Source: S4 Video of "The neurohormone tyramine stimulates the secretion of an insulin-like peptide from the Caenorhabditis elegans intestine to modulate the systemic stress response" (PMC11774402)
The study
The authors work on the nematode C. elegans and ask how tyramine, a neurohormone released during the flight response, acts on the intestine, on insulin-like peptides and on resistance to environmental stress. TYRA-3 is a tyramine receptor present in the intestine.

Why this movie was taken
It is one of a set of intestinal calcium recordings comparing wild-type and mutant worms with or without added tyramine. This is a freely moving young adult tyra-3 null mutant on an agar plate containing 30 mM tyramine, after about 5 min of acclimation. The intestine expresses the calcium sensor GCaMP6 (green, brighter when calcium rises); the grey image is apparently transmitted light, showing the body. Single panel, 5× objective. Recordings were acquired at 15 frames per second and analysed over 5 min, but the video's playback speed and exact duration are not stated. No clock or scale bar is visible in the first and last frames. Whether food is present is not stated for this video; the matching experiment in the text was apparently done without food.

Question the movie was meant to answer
With tyramine present and TYRA-3 absent, does intestinal calcium change over time, and if so where, how often and in which direction?

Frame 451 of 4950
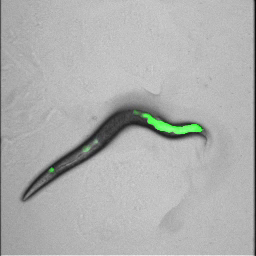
The worm's gut is a tube of 20 large epithelial cells, arranged in rings from the pharynx to the rectum and coupled by gap junctions. In feeding worms, IP3 receptors release calcium rhythmically in these cells, roughly every 50 s. Each wave normally starts in the posterior gut, spreads forward and triggers the defecation muscle contractions, although waves in the opposite direction have been reported and the rhythm changes with food (PMC2409367). The same cells store fat and secrete insulin-like peptides, so their calcium could link a stress hormone to whole-body stress resistance. Tyramine, made by neurons, can reach the gut and act on TYRA-3, a receptor generally thought to couple to Gq and so to raise IP3. With TYRA-3 absent and tyramine supplied in the agar, the recording asks what calcium activity remains.

Here the posterior intestine, leading to the whip-like tail, reports strong GCaMP6 signal with a sharp front near mid-body. The middle gut is almost dark, and the anterior gut shows only faint patches. The isolated spot just behind the pharynx lies where the first gut ring should be, so it may be one part of that ring or a separate marked cell. High posterior signal could mean a calcium rise under way, but equally a high baseline or stronger sensor expression there, exaggerated by display saturation. One frame cannot separate these.

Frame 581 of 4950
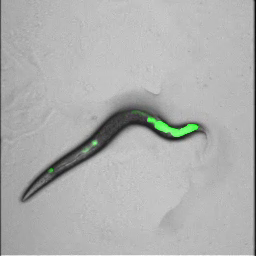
A calcium wave is passing forward through the gut. The cells just ahead of the bright posterior block light up in quick succession. A mid-body stretch that was only faintly lit becomes strong within about 20 frames, then a faint patch appears still further forward. That stretch dims gradually over the next 60 to 90 frames as a spot in the anterior gut brightens and stays raised. The video's opening card gives 10-fold playback, so time is counted here at the 15 frames per second of acquisition, and the whole sequence takes roughly 9 s.

A fast rise and slower decay fit IP3 receptors releasing stored calcium, with gap junctions probably helping each cell ring recruit the next, and pumps then clearing it. The posterior front in the last note was therefore at least partly a moving wave, although the steadily saturated block behind it may still hide changes. The hind body bends a little more, but no clear defecation contraction is visible. Wave propagation thus does not require TYRA-3; whether tyramine alters its rate needs more cycles and controls.

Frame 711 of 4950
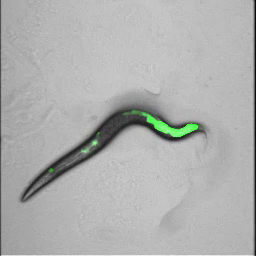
The gut is sending a second calcium wave forward. The cells just ahead of the bright posterior block reach strong GCaMP6 signal first, and the next group, over the body bend, lights up some 40 to 50 frames later, about 3 s. This front group then dims over the following 60 or so frames, while the anterior patches brighten and a small new spot appears just behind them. Such stepwise recruitment suggests that each cell ring probably has to fill with IP3 or calcium before it fires. The stretch before the anterior patches stays dark, so the wave either crosses it below display threshold or the anterior cells fire separately.

This wave reaches the bend about 11 s after the last one, well short of the roughly 50 s feeding rhythm. No defecation contraction is visible. The body holds its posture, as expected if the added tyramine still suppresses movement through other receptors: in wild-type worms, 30 mM tyramine immobilizes through LGC-55 and SER-2 (PMC4562599). The gut without TYRA-3 is therefore far from silent.

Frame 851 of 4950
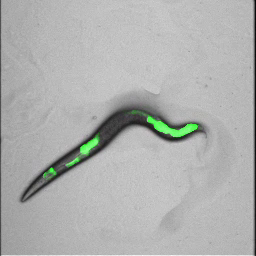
The gut sends its strongest forward wave so far, and this one recruits the front end. The cells over the body bend fire again by frame 758, roughly 100 frames after their last peak. The anterior patches swell and merge over the same period, then activity spreads forward along the gut by frame 781 and to the cells just behind the pharynx by 804 to 828. The bend cells fade first, while the anterior cells stay high and only begin to dim at the end, as expected if release moves forward and pumps clear calcium behind it.

The anterior patches were already rising before the bend cells peaked, so lingering calcium or IP3 from the previous wave may have primed them, or they may fire partly independently. The mid-gut gap stays dark. The isolated spot first noted near the pharynx is now probably part of the first gut ring, since signal outlines cells around it. Posture is unchanged, with no visible defecation contraction.

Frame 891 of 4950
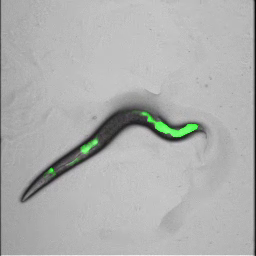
The gut is mostly recovering from the large wave, while a small new calcium rise begins just ahead of the posterior block. The anterior cells fade together over these 40 frames, under 3 s. The narrow stretch behind the pharynx and the first ring lose most of their GCaMP6 signal, while the large anterior patch shrinks but stays high. This smooth decline fits pumps returning calcium to stores, with slower clearance or more release in that patch.

At the posterior block, the leading edge thins as a slender strip in front of it brightens from about frame 871. Calcium is therefore falling in some cells while neighbours rise, perhaps the two partners of a ring out of step, and a next wave may be starting. The block's front edge is thus not fixed.

The spot near the pharynx rose with the first ring and is now falling too, only more slowly than the cells around it. It is therefore probably a part of that ring that clears calcium slowly, rather than a fixed marker.

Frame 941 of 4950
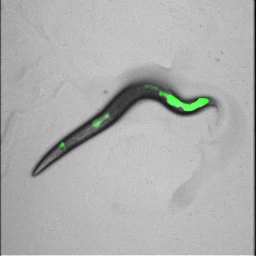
The gut keeps clearing calcium, and the small rise ahead of the posterior block dies out instead of becoming a wave. That strip is still strong at frame 899, then weakens until only faint patches remain over the bend by 933, with no cells further forward recruited. My suggestion that a next wave was starting was therefore wrong, at least so far. Too little IP3 or calcium probably reached the next cells to set off release, or their IP3 receptors were still recovering from the large wave.

The stretch behind the pharynx and most of the first ring fall below display threshold, while the large anterior patch fades more slowly and remains visible, as expected if pumps are refilling stores at different rates along the gut. The spot near the pharynx outlasts the rest of the ring but is losing signal steadily, as a slow-clearing part of that ring would. The worm's shift matches that of the plate marks, so the field moved and the animal did not crawl; its posture is still held.

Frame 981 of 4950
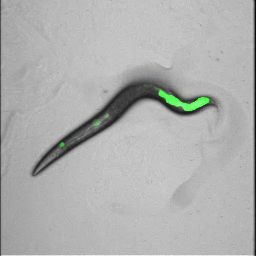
The gut cells at the front of the posterior block are releasing calcium again. The region that had nearly faded regains signal by frame 954 and widens into a solid, saturated band joined to the block by 974 to 981. The cells over the bend and the large anterior patch keep dimming meanwhile, so this is a local rise and not a brightness change along the whole animal. It also argues against a shift in focus or posture, since the body is still.

The rise comes only some 20 to 40 frames after the failed one faded, about 2 s. IP3 receptors in these cells therefore probably recover quickly, which weakens my refractory explanation for this ring, though the cells ahead could still be recovering. With no bend cells recruited yet, this may start a wave or fail like the last. The posterior gut without TYRA-3 thus keeps generating repeated rises, while calcium clearance continues in front.

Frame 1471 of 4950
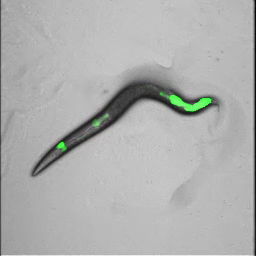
The gut sends two forward waves of growing strength, then a second large one that recruits the front end. The rise at the posterior block did spread: the bend cells brighten weakly by frames 1018 to 1072, fade, and refire more strongly near 1153 to 1171. One part of the anterior patch fires with this second wave, followed by a part further forward by about 1216. The bend cells then dim and recharge. A third rise crosses the bend from about 1250, the whole anterior patch follows within a second, then the stretch behind the pharynx near 1287 and the first ring by 1302 to 1333. The ring is still partly raised at 1471, after the stretch has cleared.

The large waves fall roughly 520 frames apart, about 35 s, with smaller ones about 8 s apart between them. Probably each weak wave fails until IP3 and refilled stores let the anterior cells fire together. The posterior block also retreats by 1471, so some of that saturated signal was calcium, not fixed expression. The spot near the pharynx brightens strongly as the ring fills, which supports its being part of the ring. No crawling or clear defecation contraction is visible.

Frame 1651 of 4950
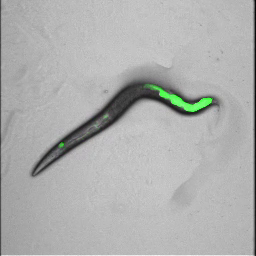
The gut has returned to small posterior waves while the front end clears calcium from the large one. The bend cells peak near frame 1501, nearly fade by 1561, then refire by 1591 to 1621, a gap of about 8 s and close to the earlier weak rhythm. The first wave recruits nothing further forward. With the second, only a small spot at the rear of the anterior patch brightens, and it weakens by 1651. This fits stores in front still refilling, or too little IP3 arriving.

The direction of spread has changed. In the first small wave, the bend and the edge of the posterior block rise almost together. In the second, the front of the bend leads near 1579, the rear of the bend follows about 1 s later, and the block's edge refills last, near 1644. This rise therefore runs backward from the bend, so the posterior gut does not always set the pace. Waves in this reverse direction have been reported in other worms (PMC2409367).

As the first ring clears, its slowest part, the spot near the pharynx, shrinks but remains. Posture is unchanged, with no clear defecation contraction.

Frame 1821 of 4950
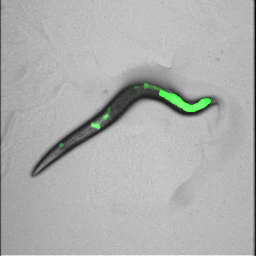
The gut fires another mid-body calcium rise, and this time part of the anterior gut follows. The bend cells are nearly dark at frame 1708, then the front end of their stretch lights up by 1736 while signal nearer the posterior block is still thin. The rest of the stretch fills by 1764, and the block's leading edge broadens by 1793 as the bend dims. This repeats the backward spread of the last small wave, so the bend is probably now leading the posterior gut.

The spot at the rear of the anterior patch brightens together with the bend, and cells ahead of it fire by 1821, about 6 s later. The rise may therefore start in mid-gut and travel both ways, with the dark gap carrying it below display threshold. Stores in front have probably partly refilled, but no full large wave has formed.

The spot near the pharynx has slowly dimmed, as a slow-clearing part of the first ring would. Posture is held; the hind body shifts slightly near frame 1690, without a clear defecation contraction.

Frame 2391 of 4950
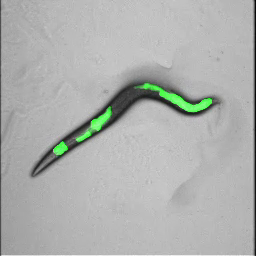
The gut completes two more large calcium waves, and both begin around mid-gut rather than at the posterior block. In the first, the front of the bend and the anterior patch rise together near frame 1822, continuing the partial rise of the last note. The rear of the bend follows near 1848, the stretch behind the pharynx near 1860 and the first ring by 1872. In the second, the front of the bend leads near 2291, the rear of the anterior patch fires near 2314, the rear of the bend near 2325, and the first ring by 2370. Calcium release therefore spreads both backward and forward from the bend region. By 2011 the front has largely cleared, and by 2296 the anterior patch is dark, yet the same cells are all high again at 2391.

Large waves so far recur every 520 to 560 frames, about 35 to 37 s. Between these two, the bend fires weakly near 2100 and 2200 to 2240, about 9 s apart. The repeat fits a slow cycle of store refilling and IP3 build-up that does not need TYRA-3; tyramine's effect on its rate still needs controls.

The spot near the pharynx persists as the ring clears, then dims by 2296, again fitting a slow-clearing part of that ring. Posture is held.

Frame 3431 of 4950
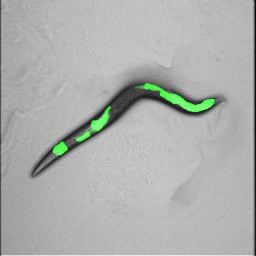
The gut keeps its two-tier calcium rhythm, with large waves regular and similar in extent. The bend cells, anterior patch, stretch behind the pharynx and first ring are all high at frames 2391, 2901 and 3431, about 34 to 35 s apart. Before the 2901 wave, the bend fires near 2602 and more strongly near 2737, with its cells rising almost together. The large wave itself lights the whole bend near 2840, the patch by 2860 and the ring by 2882.

After 2901 the front clears over some 200 frames and stays quiet, while the bend cells fire weakly near 3151 and strongly by 3299, now from the posterior block forward. The anterior patch follows by 3340 to 3365 as the bend dims, then the first ring fills and the bend refires by 3431. The lead has thus passed from the bend back to the posterior gut, which suggests several neighbouring cell groups can start a wave. Probably several pulses pass before refilled stores and enough IP3 let the front fire.

The spot near the pharynx shrinks steadily until the ring refills, supporting a slow-clearing part of that ring. The tail extends slightly, and its tip shifts a little near 2890 as the large wave peaks, too slightly to call a defecation contraction. The worm has not crawled. Without TYRA-3 the rhythm shows no sustained suppression.

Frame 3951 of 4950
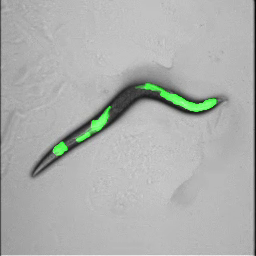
The gut completes another full cycle of its slow rhythm and returns to almost the same calcium state. The bend cells, anterior patch, stretch behind the pharynx and first ring, all high at frame 3431, clear by 3604 (except the spot in that ring) and are high again at 3951. That is about 35 s, matching the last two cycles. The new wave runs forward: the rear of the bend rises near 3872, its front near 3899, the anterior patch near 3910, the stretch behind the pharynx near 3921 and the first ring near 3933, about 4 s from bend to pharynx. The anterior patch fills in about 2 s but took some 8 s to clear after the previous wave, and the first ring cleared more slowly still. This fits rapid IP3-receptor release followed by slower pumping.

During the quiet phase, only partial rises appear ahead of the posterior block. One near 3628 stops short of the bend, and the next creeps forward to reach the front of the bend near 3817. The spot near the pharynx shrinks until the ring refills, as before. The mid-gut gap stays dark even in large waves, so weak sensor expression or overlying gonad is possible there. Without TYRA-3, this gut shows no run-down of the large waves, and posture is held.

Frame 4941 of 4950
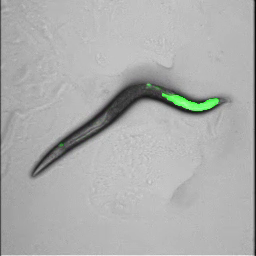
The gut fires one more large forward wave between two runs of small posterior rises. After the last large wave clears, small rises near frames 4141 and 4285 to 4330 start at the edge of the posterior block, and only the second reaches the front of the bend. The large wave then crosses the bend near 4409 to 4429, fills the anterior patch between about 4447 and 4483 and reaches the first ring near 4487, about 5 s from the rear of the bend to the ring. The bend fades as the ring finishes filling by 4510. The patch then mostly clears over about 130 frames and the ring more slowly, as expected of fast IP3-receptor release and slower pumping.

A faint rise near 4564 fails, then the rear bend cells rise weakly at about 4745 and 4890, some 9 to 10 s apart, without recruiting the front, probably while its stores refill. This large wave follows the last by about 37 s, so the next would fall after the movie ends.

With tyramine present and TYRA-3 absent, intestinal calcium therefore keeps oscillating, with no lasting rise or fall and no clear run-down of the large waves. The saturated posterior block could hide changes, and judging tyramine's effect needs the matched controls. Posture is held throughout apart from slight tail shifts, one as this wave peaks, with no clear defecation contraction.

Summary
The gut's coupled epithelial cells release calcium from stores, probably through IP3 receptors, and pumps then clear it. In this tyra-3 mutant on tyramine, the activity had two tiers. Small rises recurred in the posterior gut and the cells over the body bend about every 7 to 11 s within a series. About every 33 to 38 s (mean roughly 35 s), a large wave also recruited the anterior patch and first ring.

Eight large waves are visible, peaking near frames 810, 1335, 1895, 2385, 2895, 3430, 3950 and 4510. The first ring always fired after the anterior patch, so the front end fired forward. Behind it the direction changed. Rises ran forward from the posterior block up to about frame 1310 and again from about 3100. From about 1580 to 2340 most, including two large waves, began at the bend or anterior patch and spread backward as well. The anterior patch filled in about 2 to 4 s and cleared more slowly. Probably several small pulses pass before IP3 and refilled stores let the front fire.

The opening card states 10-fold playback, and the 4,500 image frames at 15 per second give the 5 min analysed. The same scale gives about 58 s between waves in the untreated wild-type recording, against a stated 45 to 50 s, so times are right to roughly 20%. The worm held its posture almost throughout.

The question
Yes, intestinal calcium changes over time: it oscillates, with no lasting rise or fall in the cells that can be read. The bend cells and the front of the posterior block change most often. The anterior patch, the stretch behind the pharynx and the first ring join about every 35 s, as at frames 851 and 2391, and clear between waves, as at 4941. Within each event calcium rises and then recovers.

The movie answers this clearly for timing and location, but only partly for size, because the posterior block is saturated and the mid-gut stays dark. The companion recordings give context, one animal each. A wild-type worm on tyramine without food shows a similar two-tier rhythm, with large waves about every 32 s. A wild-type worm without tyramine fires about every 58 s, and an itr-1 (IP3 receptor) null on tyramine shows only two large events in 5 min. This tyra-3 worm thus resembles the first, giving no sign that the fast rhythm needs TYRA-3. One worm cannot settle a difference in mean rate or size, and there is no tyra-3 recording without tyramine here.

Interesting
First, bend-cell pulses mostly grow in a crescendo before each large wave, typically two or three and then the large one, after which the series resets. Stores or IP3 may build up across pulses. The pattern is clear, the cause a guess. Unsaturated imaging with a store-calcium sensor and partial itr-1 loss would test it.

Second, the pause after a large wave is about 250 frames (17 s), roughly two small-wave periods, as if one beat were skipped. Failed rises near 880 and 4564 fall where that beat would be, so the pacemaker may keep ticking while nearby cells are refractory. The pause shows no trend, but late small pulses reach less far: after about frame 3600 the first pulse of each series stops short of the front of the bend. Store depletion, fasting or bleaching could explain that, although the large waves do not shrink. Longer recordings with a calcium-independent reference would help.

Third, large waves pass without clear defecation contractions, whereas the untreated wild-type worm visibly curls its tail as a wave peaks. The tail tip here moves slightly during only two large waves (near 2890 and 4490). Tyramine may block muscle through other receptors, since it immobilizes wild-type worms through LGC-55 and SER-2 (PMC4562599), or the posterior signal may be too weak to trigger proton release. Imaging gut calcium, extracellular pH and muscle together, with and without tyramine and in lgc-55 and ser-2 mutants, would separate these.

